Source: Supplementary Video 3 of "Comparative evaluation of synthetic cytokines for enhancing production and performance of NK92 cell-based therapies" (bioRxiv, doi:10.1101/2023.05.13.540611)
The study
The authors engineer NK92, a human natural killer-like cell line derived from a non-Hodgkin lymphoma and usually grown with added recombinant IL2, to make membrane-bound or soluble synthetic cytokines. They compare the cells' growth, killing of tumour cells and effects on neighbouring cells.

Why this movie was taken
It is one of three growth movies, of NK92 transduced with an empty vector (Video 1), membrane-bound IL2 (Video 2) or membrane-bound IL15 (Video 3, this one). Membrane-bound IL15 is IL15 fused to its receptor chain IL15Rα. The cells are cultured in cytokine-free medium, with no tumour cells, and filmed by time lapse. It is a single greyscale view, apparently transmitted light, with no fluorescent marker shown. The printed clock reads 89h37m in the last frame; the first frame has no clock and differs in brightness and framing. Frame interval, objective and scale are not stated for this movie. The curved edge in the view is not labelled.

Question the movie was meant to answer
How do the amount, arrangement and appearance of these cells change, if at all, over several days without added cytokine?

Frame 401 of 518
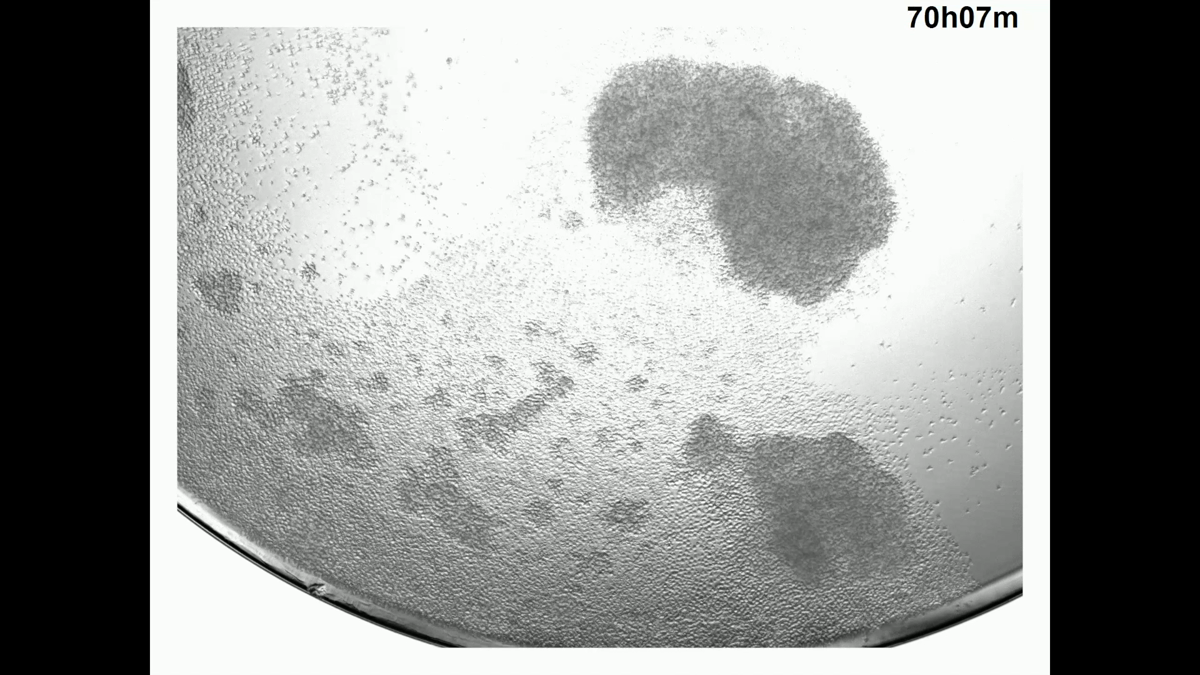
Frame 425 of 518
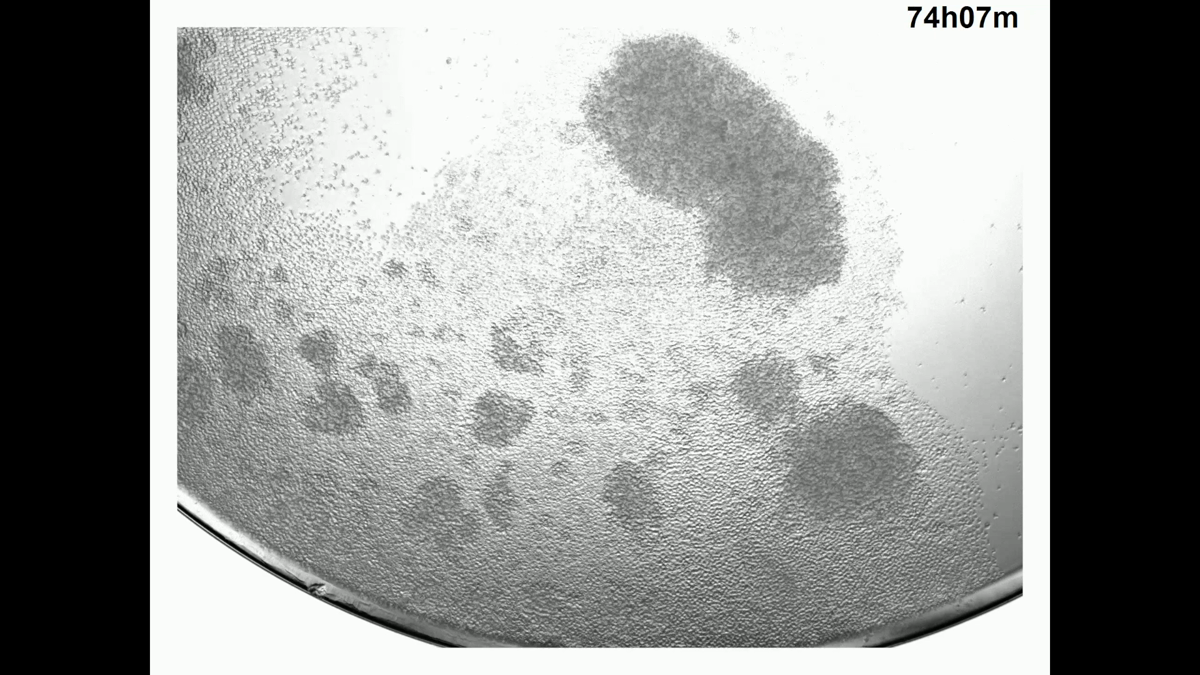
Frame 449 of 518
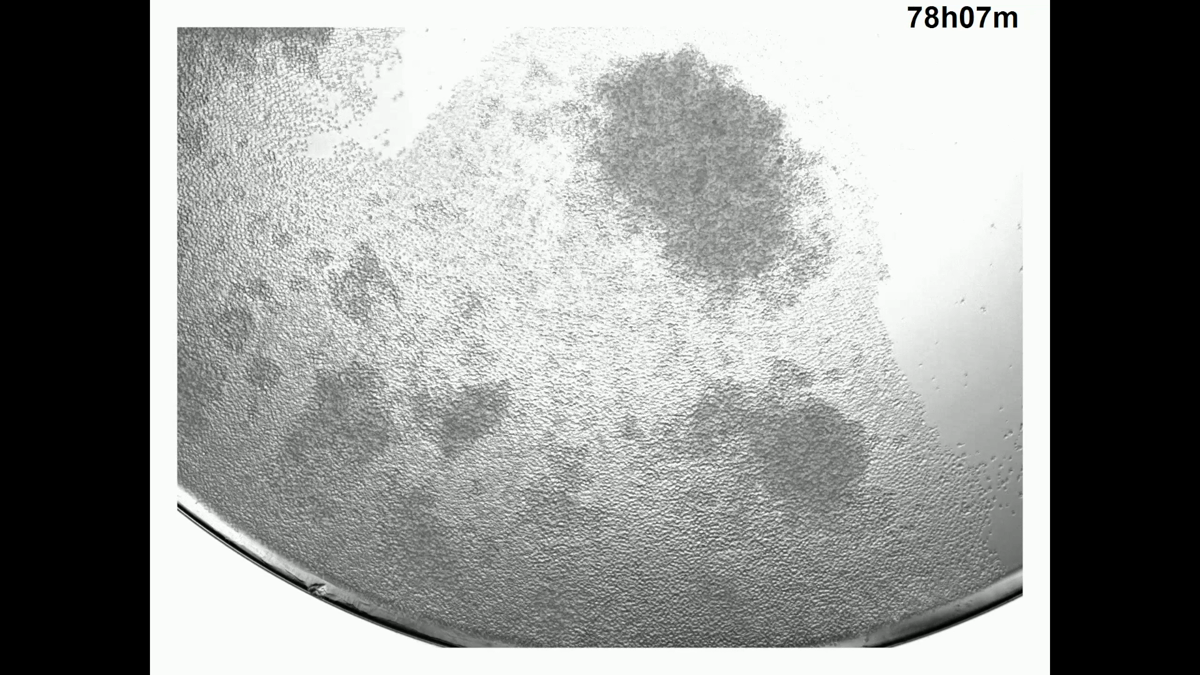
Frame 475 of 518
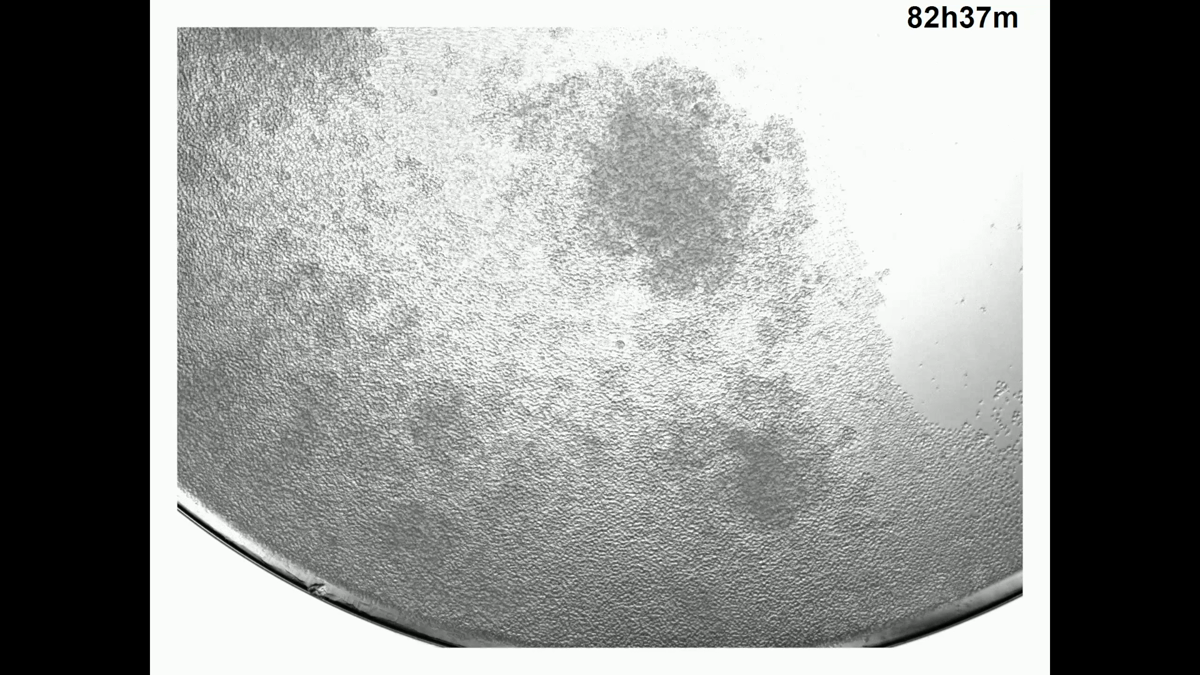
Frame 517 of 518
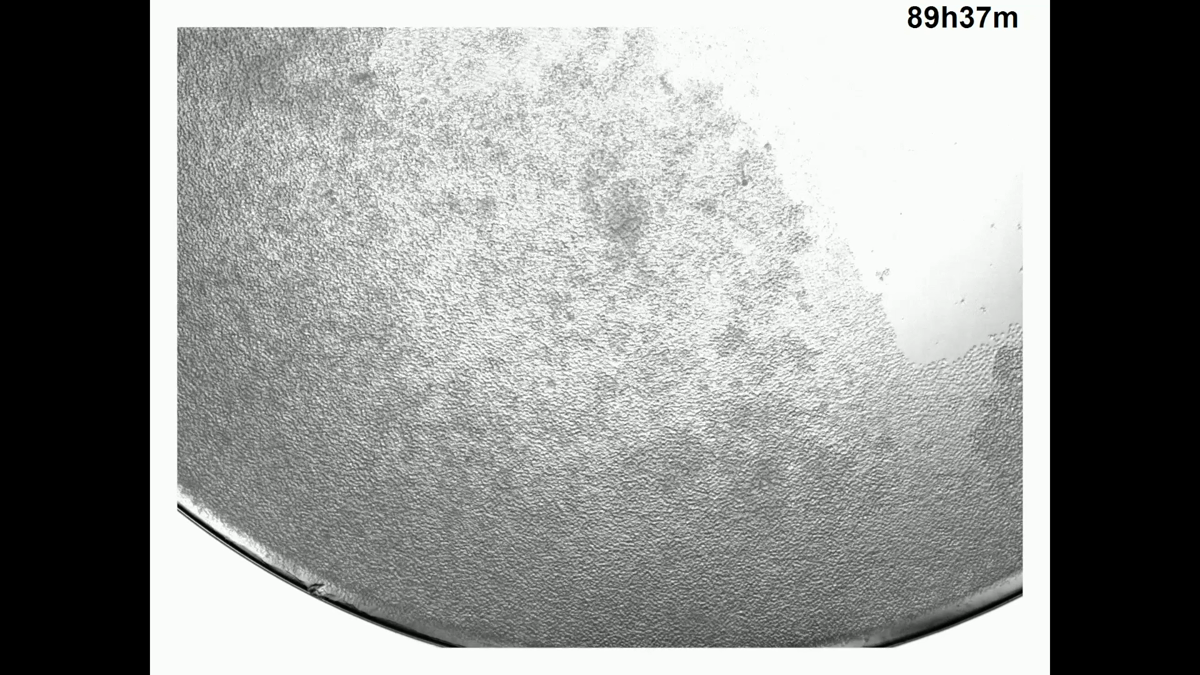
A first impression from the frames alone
Clusters of very different size and age switch from compaction to dispersal in the same window. Seen: until about 74h the large aggregate compacts and small clusters form and round up. By 77h-82h the small clusters, some only a few hours old, blur into the sheet. The large aggregate frays over the same period and is a small remnant by 89h37m, and the former rod fades too. Established: spreading versus piling of cell aggregates depends on the balance of cell-cell adhesion, cell-substrate adhesion and cell tension. Inference: cluster age or a fixed size limit does not explain near-simultaneous loss, so a shared change is likely. Candidates are floor density crossing a threshold, falling LFA-1/ICAM-1 adhesion, stronger substrate attachment, or depleted medium. It resembles a reversible wetting transition in a non-adherent lymphocyte line. Tethered IL15 might have been expected to favour continued contact.

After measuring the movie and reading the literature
Clumps of different sizes dissolve into crowded cells
In one well of NK92 cells carrying their own IL15, five of seven followed clumps of very different size and age lost half their excess density between about 77 and 85 hours, part of the clump spreading the authors already call overgrowth; why it happens was not tested.

First, what is missing. The cause of this event was not tested and cannot be from these movies: there is no medium exchange, viability dye, adhesion or traction measurement, and only one well per construct. The sharp, simultaneous switch proposed by the first reader is also not what the counts show.

NK92 cells grow in clumps. In this well, cells carrying their own IL15 build one very large aggregate, a rod-shaped body and, late on, small clusters near the wall. All end in a crowded sheet. Following bodies one by one gives seven independent ones; five lose half their excess density between 76.6 and 84.6 h, and two small ones are absorbed by the darkening sheet with no measurable loss. The large aggregate is densest at about 71 h, small clusters at 75-78 h, and the rod's edge had begun to soften before 61 h. So size and early age do not protect a clump, but timing is loose.

Dispersal itself is firm. The large aggregate loses half its area by 79.6 h at three thresholds, and its outline frays from about 76 h. Dense material falls while the sheet and total darkness rise, and the authors count more live mbIL15 cells at day 4. That argues against wholesale death, but local core death is open; rapid texture change does not help, because the failing empty-vector culture overlaps. A clock gap at 66h40 brings no shift or brightness step.

With membrane IL2, six of six large bodies fade, half-losses lying between 68.6 and 73.1 h; five peak at 64-66 h, one at 60 h. Fraying starts before the clock gap. That field is emptier than the IL15 one, which speaks against a floor-density trigger, with the caveat that views and saturation differ. Empty-vector clusters shrink, and their half-losses scatter over about 30 h. A shared change in ageing medium fits best, as an inference, at about even odds.

The authors already report it: mbIL15 cells show 'overgrowth (clump spreading and degradation)' sooner than mbIL2, and Fig. 3A shows the sheet at 85 h. The supplement text adds only titles. My density measure turns earlier in mbIL2, while mbIL15 disperses further; one field each cannot decide. What is left as new is per-clump timing. Published NK92 work covers clumping and diffusion limits; wetting is known for carcinoma spheroids. Low interest unless replicate wells with fresh medium at 60-70 h show that clumps then stay compact.

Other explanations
1. Floor crowding, as trigger or as concealment. For: the sheet thickens through the window, and 2 of 7 bodies are simply absorbed. Against as trigger: Video 2 bodies turn when median field attenuation is 0.003-0.005 and 24-29% of the field exceeds 0.03, against 0.045-0.062 and 60-69% in Video 3 (different fields and saturation; ground beside the V2 bodies is already partly covered). About 20% as trigger; certain as a contributor to the visual loss of small clusters.
2. Death and breakdown of clumps (the authors' 'degradation'). For: their wording; core-death risk in large NK92 aggregates (PMC11555828). Against: total attenuation rises and live counts rise. Texture turnover (r about -0.03 to 0.13 over 30 min) does NOT settle it: most empty-vector sheet readings are also low (0.09-0.29). About 15%.
3. Intrinsic wetting transition (more substrate grip or fluidity). For: clumps flatten into a sheet. Against: no height, traction or reversal data for any single body. About 10%.
4. Handling at the 66h40-67h37 gap. Against: Video 2 peaks and fraying precede it, and Video 3 clusters grow for 7 h after it. About 5%.

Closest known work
Nearest: the source preprint 10.1101/2023.05.13.540611 (opened, passages): same movie and dispersal, named overgrowth. Left as new: only per-clump timing (5 of 7 in Video 3, 6 of 6 in Video 2).
PMC11555828 (opened, passages): NK-92MI aggregates, core-death risk; dispersal by rotation, not spontaneous.
PMC10992792 (opened, passages): NK-92 aggregate in flasks, dispersed in a stirred bioreactor; no timing.
PMC5225448 (opened, passages): NK clusters and IL2 signalling; the word search found no cluster dissolution.
PMC12442610 (opened, passages): active wetting of carcinoma spheroids; adherent cells with an induced gene, not lymphocytes.
PMC10886500 (opened, passages): review of LFA-1/ICAM homotypic adhesion; no dispersal timing in the passages.
PMC6143661 (abstract only): disrupting LFA-1/ICAM-1 disrupts T-cell clustering; not spontaneous.

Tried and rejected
Fixed-threshold counts of small clusters: rejected, the sheet nears the threshold. Early large-body areas before about 58 h in a check: discarded, merging bodies swap labels. Fixed Video 2 regions gave tighter synchrony (peaks 63.7-65.7 h, half-losses 70.7-72.7 h for 6 of 6) than moving tracks (60.2-65.7 and 68.6-73.1 h); the looser tracked figures are used. Motion as proof of life: withdrawn, the empty vector overlaps. In Video 2 total attenuation rises only slightly (29,151 to 33,461 from 65.7 to 86.1 h), and body B2's regional attenuation falls steadily as it leaves frame. Shift and lamp drift tested and rejected. Reversibility not seen for any single body. Ten searches found no timed spontaneous NK92 clump dispersal; weak evidence of absence.

